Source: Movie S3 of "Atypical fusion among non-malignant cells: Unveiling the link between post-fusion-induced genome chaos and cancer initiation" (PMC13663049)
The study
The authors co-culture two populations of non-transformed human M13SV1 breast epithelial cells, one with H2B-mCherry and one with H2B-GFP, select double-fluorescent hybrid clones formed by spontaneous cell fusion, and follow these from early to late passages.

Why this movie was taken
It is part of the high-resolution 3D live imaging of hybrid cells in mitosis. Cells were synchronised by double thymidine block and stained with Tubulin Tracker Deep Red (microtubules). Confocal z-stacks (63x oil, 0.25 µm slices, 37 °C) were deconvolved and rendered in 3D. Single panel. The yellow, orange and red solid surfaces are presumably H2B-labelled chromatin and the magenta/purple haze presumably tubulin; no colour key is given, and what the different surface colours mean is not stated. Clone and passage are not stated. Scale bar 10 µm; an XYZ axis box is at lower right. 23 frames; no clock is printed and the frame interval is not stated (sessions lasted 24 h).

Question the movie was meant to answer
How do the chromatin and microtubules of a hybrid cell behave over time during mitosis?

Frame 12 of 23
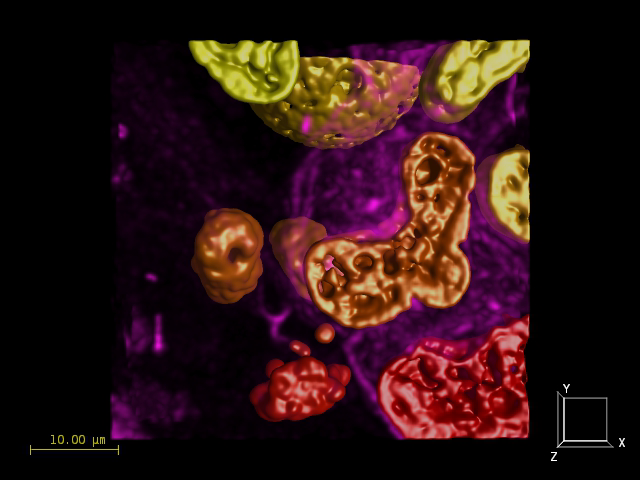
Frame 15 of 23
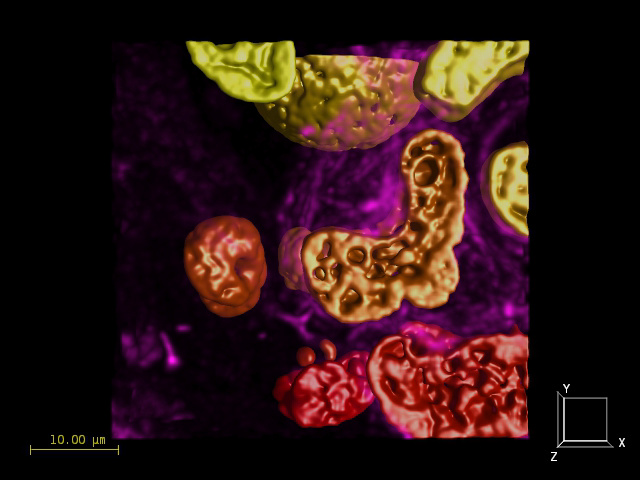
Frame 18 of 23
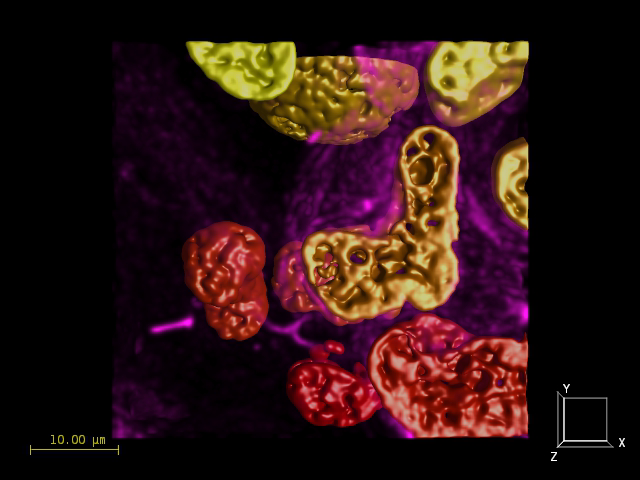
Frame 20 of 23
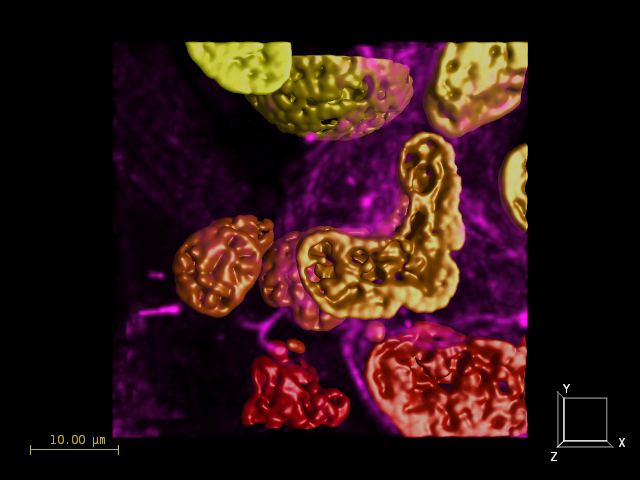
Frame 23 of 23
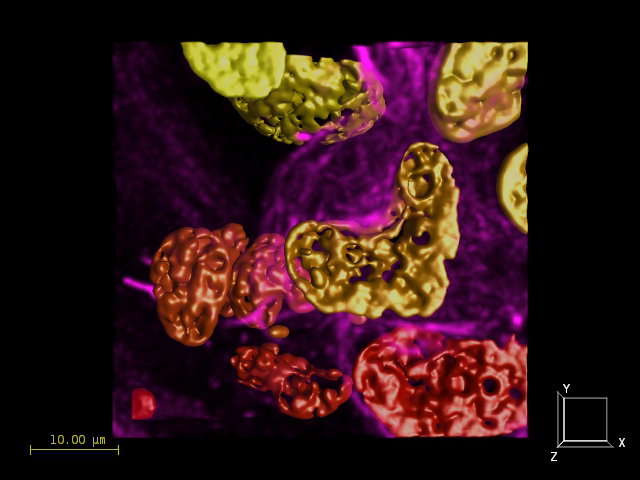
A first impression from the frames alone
A single Y-shaped tubulin link joins three daughters and loses one arm first. Seen: broad midzone strands become one compact three-armed bundle that persists to about frame 22. At frame 23 the arm toward the lower nucleus is reduced to a faint tail, while tubulin still runs between the upper two sets. Inference: three furrows share one midbody-like junction whose bridges are released one at a time. Which bridge is cut first would decide which daughters stay joined. Rotation or microtubule loss without abscission could look the same.

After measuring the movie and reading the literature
Three daughter cells share one Y-shaped microtubule bridge
In one fused breast cell dividing three ways, microtubules gathered into a Y-shaped bridge seen in 14 of 14 late frames; the arm said to be lost first is dimmer in the last frame but still traceable there, so no order of cutting is shown.

Depth, midbody identity and cutting cannot be tested here: there are no raw slices, no membrane or midbody label, and no frame after 23. Everything below is one cell in one movie.

A hybrid breast cell divides into three chromatin sets at frame 7. Loose microtubule strands fill the gaps in frames 8-9 and collapse by frame 10 into one thin Y, whose arms point towards the three sets. I traced the Y in 14 of 14 frames, 10 to 23. All three arms beat background in 12 of 14; two arms fail at frame 15, and one at frame 22 where it meets a chromatin surface. The junction brightens from 111 to 236 by frame 22. The one bipolar cell, Movie S1, makes a two-ended bridge. A Y is what three midzones swept together would give. That furrows did this, and that the Y is a midbody, is inference. Two bundles meeting only in projection stay possible.

The claim that the lower arm is lost first is not supported. At frame 23 that arm is dimmer, bends under a chromatin fragment and continues. Its distal stretch averages 71 with a weakest pixel of 51; 250 background paths gave at most 46 and 37. But three results count for the first reader. The arm's far half falls 145, 95, 70 over frames 21-23, its lowest in 14 frames. The other arms stay at 140 and 126. And my test misses artificial cuts of about 0.8 um in 5 of 5 trials, finding 4 of 5 at 1.2 um. So thinning is plausible and a narrow cut is not excluded. Earlier dips recovered: the lower arm at frame 14 (74, then 114) and the upper-right at frame 22 (77, then 126). With only one arm dimming at the end, no order of release is shown. Bleaching is unlikely, as background rises.

Repetition is not testable: S2 is static, and S13 and S14 have no tubulin.

The paper labels this movie tripolar mitosis; the passages I read describe no bridge. Main Figures 2 and 3 could not be opened; I saw Figure S1, which is unrelated. The nearest paper I opened, PMC3071733, reports tripolar daughters linked by two midbodies, or fused daughters joined to the bridge by two microtubule structures. What is left as new is one example of a single lasting Y. Raw slices of frames 21-23 and later time points would decide whether the lower arm parts.

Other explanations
1. Two two-ended midbodies overlapping in projection. For: published tripolar cells had two midbodies (PMC3071733); no depth information. Against: a junction is traced in 14 of 14 frames while its position and arm angles change. About 17%.

2. Lower arm cut by f23. For: its far half falls 145, 95, 70 over f21-23 while the other two read 140 and 126; cuts of about 0.8 um escape my test in 5 of 5 trials. Against: no gap seen, path minimum 51 above null, and no later frame. About 10%.

3. Bend, depth change or occlusion by the fragment makes the arm look lost. For: the arm curves under the fragment and reappears; dips in other arms recovered in the next measured frame. Against: traced path pixels in f23 are tubulin-only, so occlusion does not itself explain the dimming. About 40% as main cause.

4. Gradual microtubule loss without a cut. For: two-step dimming. About 40%.

Rivals 2-4 concern only the dimming and can combine; rival 1 concerns the Y.

5. Whole-frame bleaching or scaling. Against: background red rises 14 to 25 and the other arms stay bright. Under 3%.

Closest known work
Nearest: PMC3071733 (opened; text only). Live imaging of chrysotile-treated lung cancer cells: tripolar metaphases gave three daughters 'linked by two midbodies'; where two of three fused, they were 'linked to the intercellular bridge by two structures of microtubules'. Same: microtubule bridges joining the products of a tripolar division, one form close to a Y. Different: two midbodies rather than one three-armed junction, treated cancer cells. Left as new: one example of a single Y lasting 14 frames, in a hybrid of non-transformed breast cells. Arm order is not left as new, because it is not shown.

PMC4891019 (opened): multipolar telophases whose daughters fuse, mislocalised bridge proteins; no three-armed bridge in passages read.
PMC6721694 (opened): heat-induced multipolar divisions, two-cell bridges; no Y in passages read.
PMC13325660 (opened): spontaneous tripolar mitosis in MCF10A, cytokinesis failure; no bridge structure in passages read.
PMC5575028 (not opened, abstract only): tripolar mitosis in human embryos, genome partitioning.

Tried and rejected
- Gap test on the lower arm at f23: no gap, but synthetic cuts show it is blind to about 0.8 um (0 of 5 found) and finds 4 of 5 at 1.2 um and 5 of 5 at 1.9 um.
- Mean-brightness null in f10-18: rejected, contaminated by a bright rod.
- 'One-frame dip only', in my first draft: withdrawn, the far half already fell at f22.
- Bleaching or scaling: background and global blue signal rise.
- Repeated frames: none in the main movie; S1 frames 20/21 and 22/23 gave identical bridge profiles.
- S13 and S14 as repeats: no tubulin channel.
- Main Figs 2 and 3: not available.
- Ten searches of titles and abstracts found no three-way midbody paper.

